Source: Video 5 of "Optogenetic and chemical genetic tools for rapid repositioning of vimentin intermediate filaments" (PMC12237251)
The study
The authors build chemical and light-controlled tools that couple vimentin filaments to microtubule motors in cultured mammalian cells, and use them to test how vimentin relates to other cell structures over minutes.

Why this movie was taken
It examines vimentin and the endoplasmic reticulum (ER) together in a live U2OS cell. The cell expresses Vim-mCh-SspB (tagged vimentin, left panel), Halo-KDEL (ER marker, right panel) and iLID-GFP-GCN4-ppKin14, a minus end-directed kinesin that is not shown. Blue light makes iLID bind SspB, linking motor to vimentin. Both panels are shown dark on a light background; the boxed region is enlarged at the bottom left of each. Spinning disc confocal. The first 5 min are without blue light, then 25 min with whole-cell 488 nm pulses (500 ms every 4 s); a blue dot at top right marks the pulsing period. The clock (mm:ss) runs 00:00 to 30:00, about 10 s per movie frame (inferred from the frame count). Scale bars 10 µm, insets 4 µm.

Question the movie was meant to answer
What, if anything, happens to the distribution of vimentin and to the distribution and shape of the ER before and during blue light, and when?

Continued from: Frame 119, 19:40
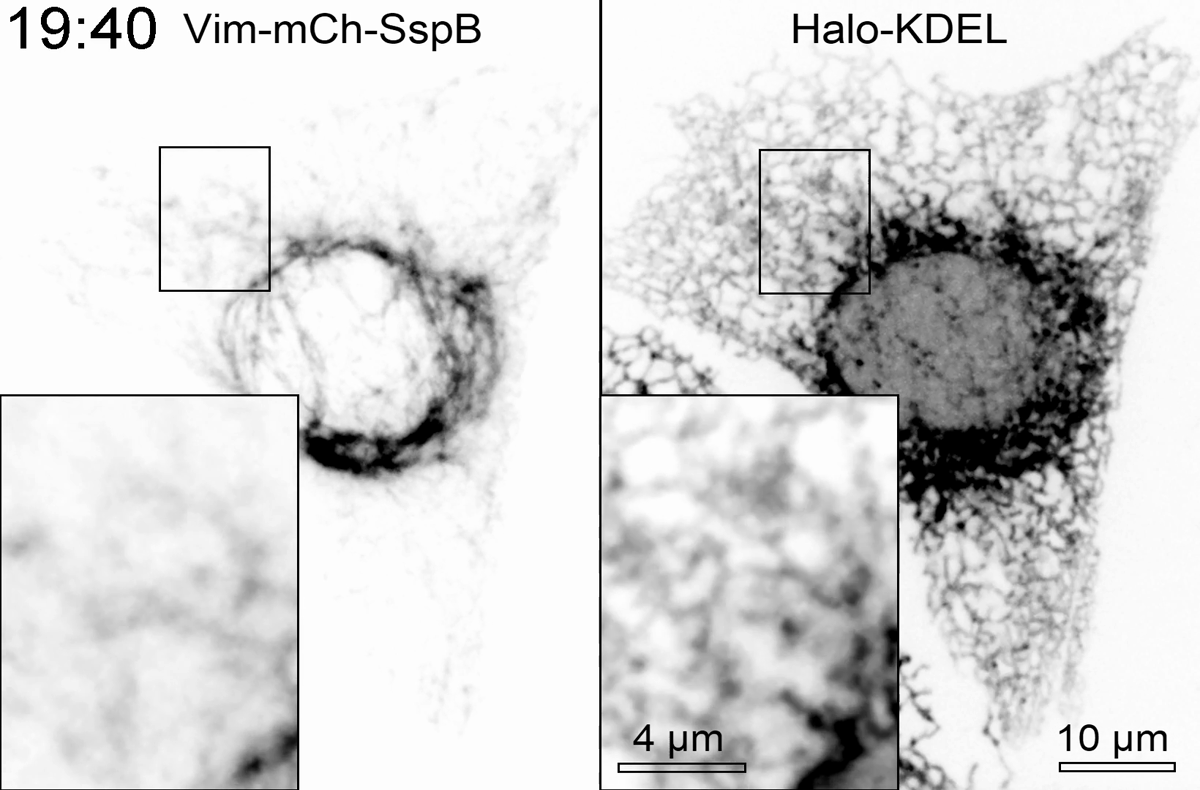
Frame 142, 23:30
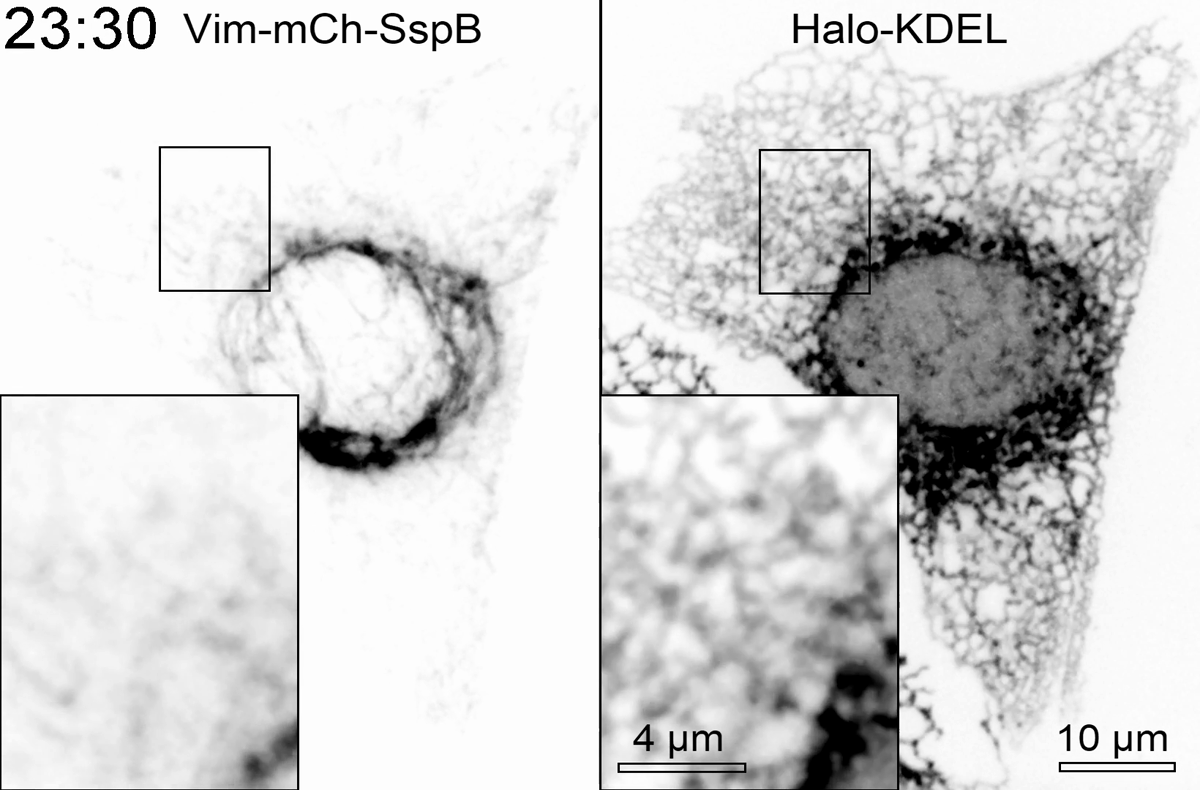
Vimentin has reached a near-steady collapsed state: ppKin14 probably now holds the cage under load, with little further net transport. The thick band below the nucleus and the strands around it barely move, and the nucleus stays compressed inside them. The last filaments in the boxed region become fainter, with only traces left in the lower extension, though bleaching could contribute to this slow dimming.

The ER keeps remodelling around this nearly fixed cage. Below the nucleus, its dense border loosens and, from about 21:40, thick tubules and small clumps again reach outward into the extension, while the vimentin band stays tight. Peripheral ER continues to gain signal in the lower extension and the upper part of the cell. Membrane drawn in during the collapse therefore seems to be returning outward as tubules, probably along microtubules, so the ER was coupled to moving vimentin but is not locked to the collapsed cage.

In the boxed region, the large openings are divided or narrowed into a finer, more even mesh by 23:30. Peripheral tubules still form connected polygons to the cell edges, so ER dynamics and spread continue with very little vimentin there.

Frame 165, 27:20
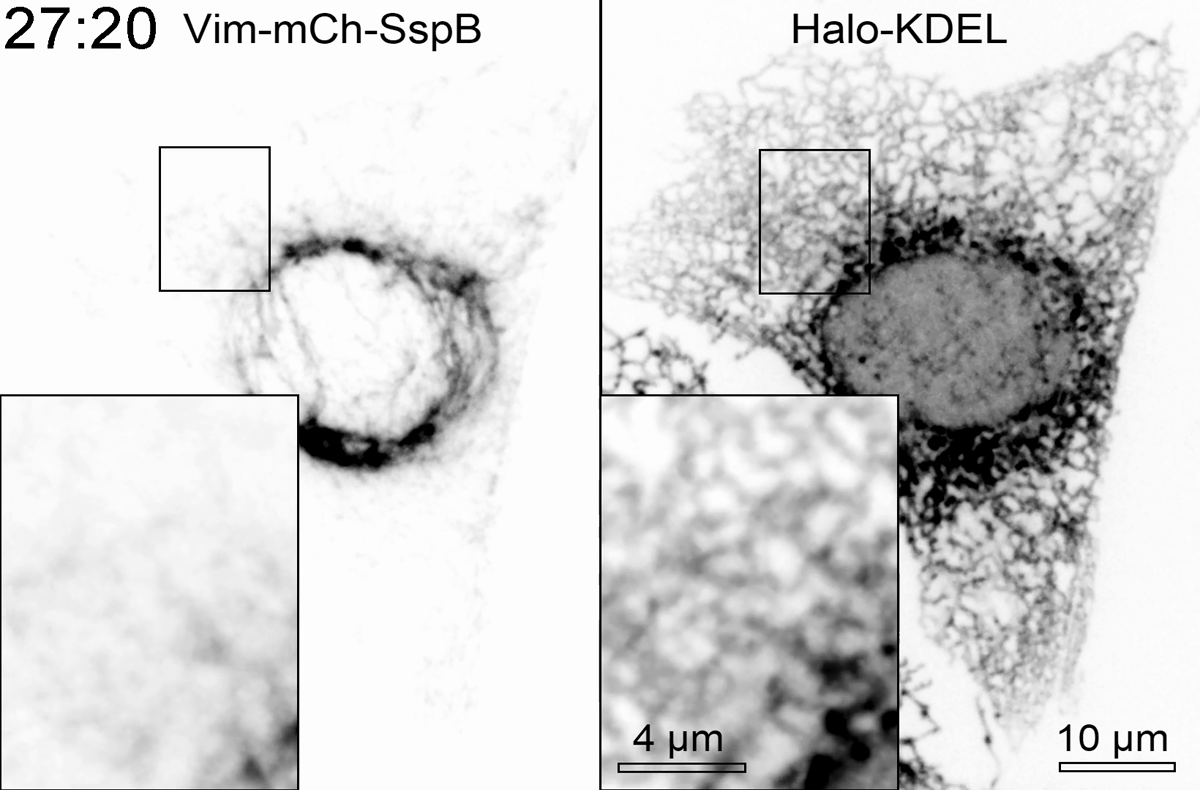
Vimentin stays collapsed under continued pulsing, but the cage eases slightly. The thick band below the nucleus holds its place and shape, while strands on the straight side of the cell move a few tenths of a micrometre outward and the nuclear outline widens a little toward them. ppKin14's pull may now be met by an elastic nucleus pushing back, or cage tension may have relaxed; nuclear tilt could look similar. Outside the cage, the remaining faint filaments fade a little more, and bleaching may contribute.

The ER continues to remodel without a moving vimentin front. In the boxed region, a large mesh opening widens around 24:10 to 24:50, persists to about 26:00, then is divided by tubules by 26:40. The dense ER at the nuclear corner of the box separates into smaller clumps, and the crowded ER beside the nucleus also looks looser by 27:20, although focus could affect this.

Below the nucleus, ER remains dense with a ragged, shifting border, while the lower extension has regained about its dark level of ER and the upper periphery has partly recovered. With vimentin nearly still, ER movement is again local and undirected, much as in the dark baseline.

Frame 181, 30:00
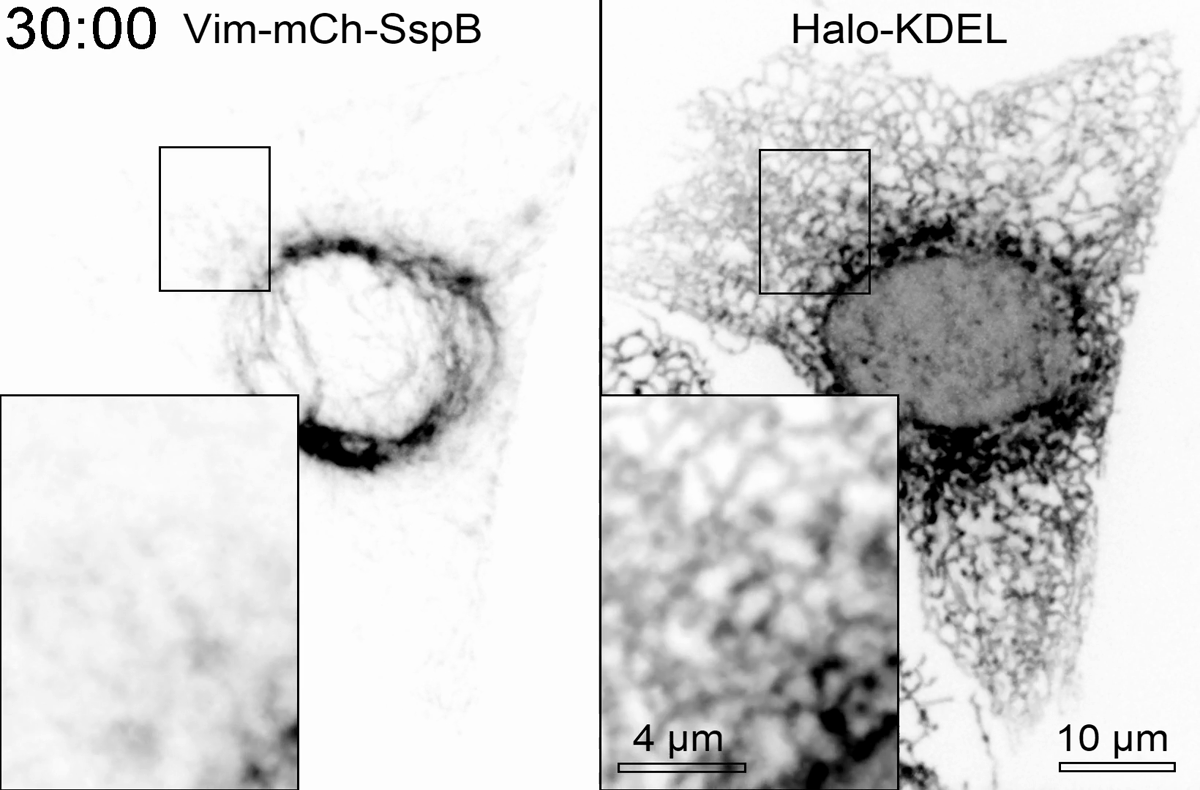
Vimentin ends the recording collapsed: its band below the nucleus keeps its place and shape from 27:20 to 30:00, probably because ppKin14's pull is still balanced by the resistance of an entangled cage. On the straight side of the cell the cage and nuclear edge ease outward a little further, so the nucleus has partly re-expanded, although its outline remains smaller than before light.

The ER keeps rearranging around it. In the lower extension, open polygons give way to a finer mesh with more tubules running lengthwise, clearest by 30:00, possibly as tubules extend along microtubules. Dense ER below the nucleus keeps its ragged border and short outward projections. In the boxed region, polygons are repeatedly divided and re-formed where almost no vimentin remains.

Overall, vimentin retracts from about 05:10, mostly by 12:00, then tightens until about 20:00. The ER moves inward with it from the first frames of light, piling up near the nucleus and thinning the periphery, yet its tubules never leave the cell edges and later refill much of what was drained. In this one cell, moving vimentin drags ER membrane, but a spread, dynamic tubular ER does not require a spread vimentin network.

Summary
Vimentin and the ER move together when light recruits ppKin14 to vimentin, but only vimentin stays collapsed. During the dark baseline (to 05:00), both networks stayed spread and showed no inward drift, while ER tubules kept rearranging. By 05:10 vimentin began running toward the nucleus, at first about 0.7 to 0.9 µm/min in the periphery, probably as motors walked toward microtubule minus ends. Most retraction had occurred by 12:00, tightening continued until about 20:00, and the cage then changed little.

The ER started moving inward in the same frames, in the same directions and slightly more slowly. Membrane piled up around the nucleus, densest at about 13:00 to 14:00, while ER signal in the upper periphery fell about 40% by 12:00. Tubules still reached the cell edges throughout. From about 14:00 the lower extension refilled to its dark level, the upper periphery recovered partly, and the outer part of the cell beyond the boxed region stayed sparse. Moving vimentin therefore drags ER, through links or entanglement that slip, whereas microtubules and membrane-shaping proteins probably keep the network spread and rebuild it.

The nucleus also shrank in outline inside the tightening cage, losing roughly 3 µm in height by about 20:00, then partly re-expanded sideways.

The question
Vimentin collapses around the nucleus after the scheduled start of blue light, and the ER is pulled inward with it without losing its reach. The movie answers the distribution question clearly for this cell: 00:00 and 03:50 show the spread baseline, 05:10 to 05:40 the joint start of movement, 12:00 the denser perinuclear and thinner peripheral ER, and 23:30 and 30:00 extended ER where vimentin is largely gone. On ER shape, crowded ER becomes a compact ring and then loosens, while the peripheral tubular mesh persists; fine remodelling was already present in the dark. The ER of a neighbouring cell does not show the inward drift, which argues against stage movement. Without a control with the motor but without vimentin coupling, and with one treated cell, the nature of the link cannot be established.

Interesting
1. ER and vimentin flow inward together from 05:10, and the ER lags more as vimentin thins. I am fairly sure of the shared movement, less of the cause. RNF26 and other ER proteins bind vimentin (PMC10505911), but in a companion recording of an RNF26 knockout cell under local light the ER still moved with vimentin, so other linkers or entanglement may suffice. Compare flow of both networks in several linker knockouts, with motor recruited to a cargo other than vimentin.

2. Peripheral ER refills after about 14:00 while vimentin stays collapsed. Tubule growth along microtubules may outpace a weakening drag. Confidence is moderate. Repeat with microtubules depolymerised after collapse, and with light turned off.

3. The nuclear outline is about a quarter smaller in area at 19:40 than at 05:00, and still about an eighth smaller at 30:00. The cage probably compresses it, but a change in nuclear height, tilt or focus, or ER covering the rim, could contribute. Confidence is moderate for the change. Measure nuclear shape in three dimensions with a lamin marker, with and without motor recruitment.

